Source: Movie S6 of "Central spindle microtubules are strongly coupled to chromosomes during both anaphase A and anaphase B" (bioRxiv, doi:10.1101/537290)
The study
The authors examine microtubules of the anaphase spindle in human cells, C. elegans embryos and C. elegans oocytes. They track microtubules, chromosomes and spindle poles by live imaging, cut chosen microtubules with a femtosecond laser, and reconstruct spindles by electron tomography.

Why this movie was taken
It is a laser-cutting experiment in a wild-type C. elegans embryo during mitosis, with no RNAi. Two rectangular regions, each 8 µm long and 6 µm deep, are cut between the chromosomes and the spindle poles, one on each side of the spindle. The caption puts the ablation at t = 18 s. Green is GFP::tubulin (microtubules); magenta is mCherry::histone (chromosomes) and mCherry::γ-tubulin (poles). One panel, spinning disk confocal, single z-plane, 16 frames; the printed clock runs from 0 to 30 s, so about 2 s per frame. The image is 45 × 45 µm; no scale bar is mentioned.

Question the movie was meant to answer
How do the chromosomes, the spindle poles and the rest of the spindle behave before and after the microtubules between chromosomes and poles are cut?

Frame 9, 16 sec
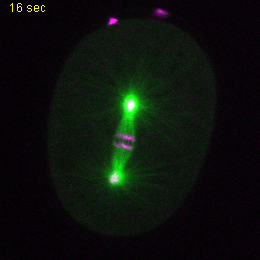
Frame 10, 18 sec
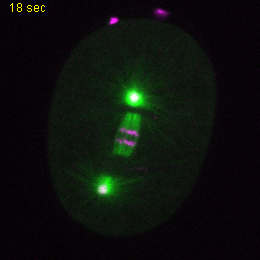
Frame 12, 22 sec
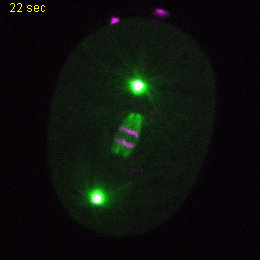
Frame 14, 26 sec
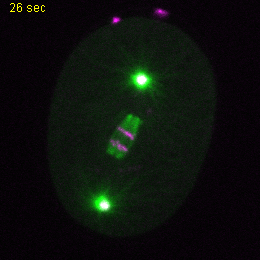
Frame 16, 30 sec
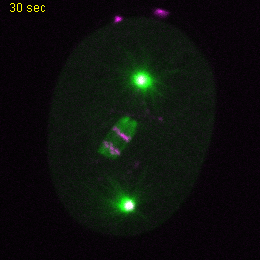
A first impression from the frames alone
Sisters move apart inside a unit that barely lengthens, so the chromosomes approach the severed ends. From 18 to 30 s the sister gap grows by about 1.1 µm (1.8 to 2.9 µm). The whole unit, end to end, grows by only a few tenths of a micrometre (about 7.7-7.8 to about 8 µm). If an interzone push moved each sister and its stub as a rigid piece, the unit should lengthen as much as the gap. Part of the outward motion therefore seems to be absorbed as stub shortening, mostly on the posterior side. Either the severed ends are lost at nearly the rate at which the sheets advance, or the chromosomes move outward along stub microtubules that are held nearly still. The second would be anaphase A-like movement without a pole. This adds to the simple push reading. The mismatch is a few pixels, so tilt or focus change could cause much of it.

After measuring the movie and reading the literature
Chromosomes near one cut end after double severing
In one worm embryo whose dividing spindle was cut from both poles, the two chromosome sets moved about 1.1 micrometres further apart but the isolated piece lengthened by only about 0.4 in the image plane, because one of its two microtubule stubs got shorter while the other kept its length.

Two tests that would settle the cause cannot be run here: a z-stack to exclude a bend of one half, and a mark on the stub microtubules to show which end is lost. What follows is one movie, one plane.

When both ends of an early-anaphase C. elegans spindle are cut away, the isolated piece holds two chromosome sheets and a stub of microtubules outside each. If each sheet and stub were pushed out as a solid block, the piece should lengthen as much as the sheets separate.

It does not. From 18 to 30 s the gap grows about 1.07 µm and the tip-to-tip length about 0.4 µm. One of two stubs accounts for almost all of this. The stub on the polar-body side, presumed anterior, stays at 3.2-3.3 µm; the other falls from 2.4 to 2.0 µm by 28 s and 1.7 µm in the dim last frame. Axis, threshold and strip do not change this, and a synthetic rigid push was read correctly by the same code. The posterior rate is uncertain, 1.8 to 3.2 µm/min, because its sheet broadens.

The paper reports the continued separation at 5.2 µm/min; our 5.15-5.4 agrees. No passage read measures the stub ends. Its Figure 5B stills, apparently another embryo, show the mismatch by eye, gap up about 1.4 and unit about 0.6 µm, but the other kind of stub, the longer one, shrinks most. No polarity rule follows.

Half-spindles shorten in early anaphase anyway: 2.1-2.5 µm/min per side before the cut in this cell, 1.2-1.6 in the uncut movie and 0.8-1.1 in gpr-1/2(RNAi). One posterior stub resembles that; the anterior stub, which stopped shortening, speaks against simple continuation. Redemann 2017 is the nearest result: kinetochore microtubules shortening from their pole-facing ends. Pole-facing end loss is therefore the leading reading for the shortened stub, inferred only; the tubulin profile is too flat to decide.

The main rival is geometry. The unit swings 23°. Uniform tilt fails, since one stub is constant; a local bend would need 33-43°, while brightness near the sheet is steady to 28 s. Roll of a slanted cut face is untested.

So: the mismatch is confirmed in this movie; shortening of one stub is probable; its mechanism, and anaphase A along stationary microtubules, is untested. The new part is the measurement itself. A bleached stripe on each stub with z-stacks, with and without KLP-7, would decide.

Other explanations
1. Posterior half bends out of the plane, or the unit rolls and a slanted cut face is sectioned elsewhere (0.3). For: single z-plane; in-plane swing of 23°; posterior sheet broadens, median sigma 0.28 to 0.45 µm by frame 15; frame 16 dims. Against: a stub of constant true length would need a 33° bend by frame 15 and 43° by frame 16, rising 1.3-1.6 µm, yet posterior tubulin near the sheet keeps its brightness to frame 15. Uniform tilt would scale gap and both stubs alike, which is not seen; blur alone fails the simulation. Roll was not tested.
2. Chromosome-end loss or sliding along stub microtubules held nearly still (0.12). For: KLP-7-dependent anaphase A exists in zygotes; the posterior outer edge stays at 3.25-3.38 µm from the reference centre. Against: anterior edge moves out with its sheet, 4.15 to 4.62 µm, so stationary microtubules hold in at most 1 of 2 stubs; that centre is only the histone centroid, so the edge may be still only in that frame.
3. Fading of non-kinetochore microtubules shifts the apparent edge (0.15, may coexist). For: stub tubulin falls 314 to 229 anterior, 170 to 107 posterior. Against: three edge thresholds agree; simulated dimming has no effect.
4. Bleaching or saturation: unlikely; cytoplasm steady at 21-22, stub profiles below 255.
5. Rigid push of both stubs: fails in 1 of 2 stubs in this plane; fits the anterior one.

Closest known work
Nearest: PMC5437269 (Redemann 2017; passages opened). Same embryo; kinetochore microtubules inferred to shorten from minus ends, chromosome ends nearly static. Differs: tomography, models, metaphase bleaching; no double-cut stub lengths in the passages read.
PMC12621997 (2025 preprint; passages opened): KLP-7-dependent anaphase A in the first ~50 s. Differs: poles attached, midzone cuts, stronger anteriorly, the opposite side to ours.
PMC13448692 (2026; passages opened): pole-to-chromosome cuts at 2- to 16+-cell stages leave chromosome separation unaffected. Differs: no stub or unit length in the passages read.
PMC6066604 (crane-fly; passages opened): chromosomes with severed kinetochore microtubules keep moving poleward, stub and chromosome together.
PMC6743361 (published source paper): tried, not available.
Left as new: only the measured mismatch between gap and unit length after a double cut, with one stub constant and one shortening, in 1 movie.

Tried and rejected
Axis angle, edge threshold, lateral strip, dimming and posterior blur do not remove the mismatch. Choice of sheet edge changes the size but not the sign. Uniform tilt rejected by argument; a 33-43° bend computed and thought unlikely, not excluded. The tubulin profile as a natural mark was inconclusive. My earlier comparison of the summed stub rate with the summed half-spindle rate was dropped: the sum hides that one stub did not shorten. Anterior/posterior naming rests on the polar bodies and is inferred.

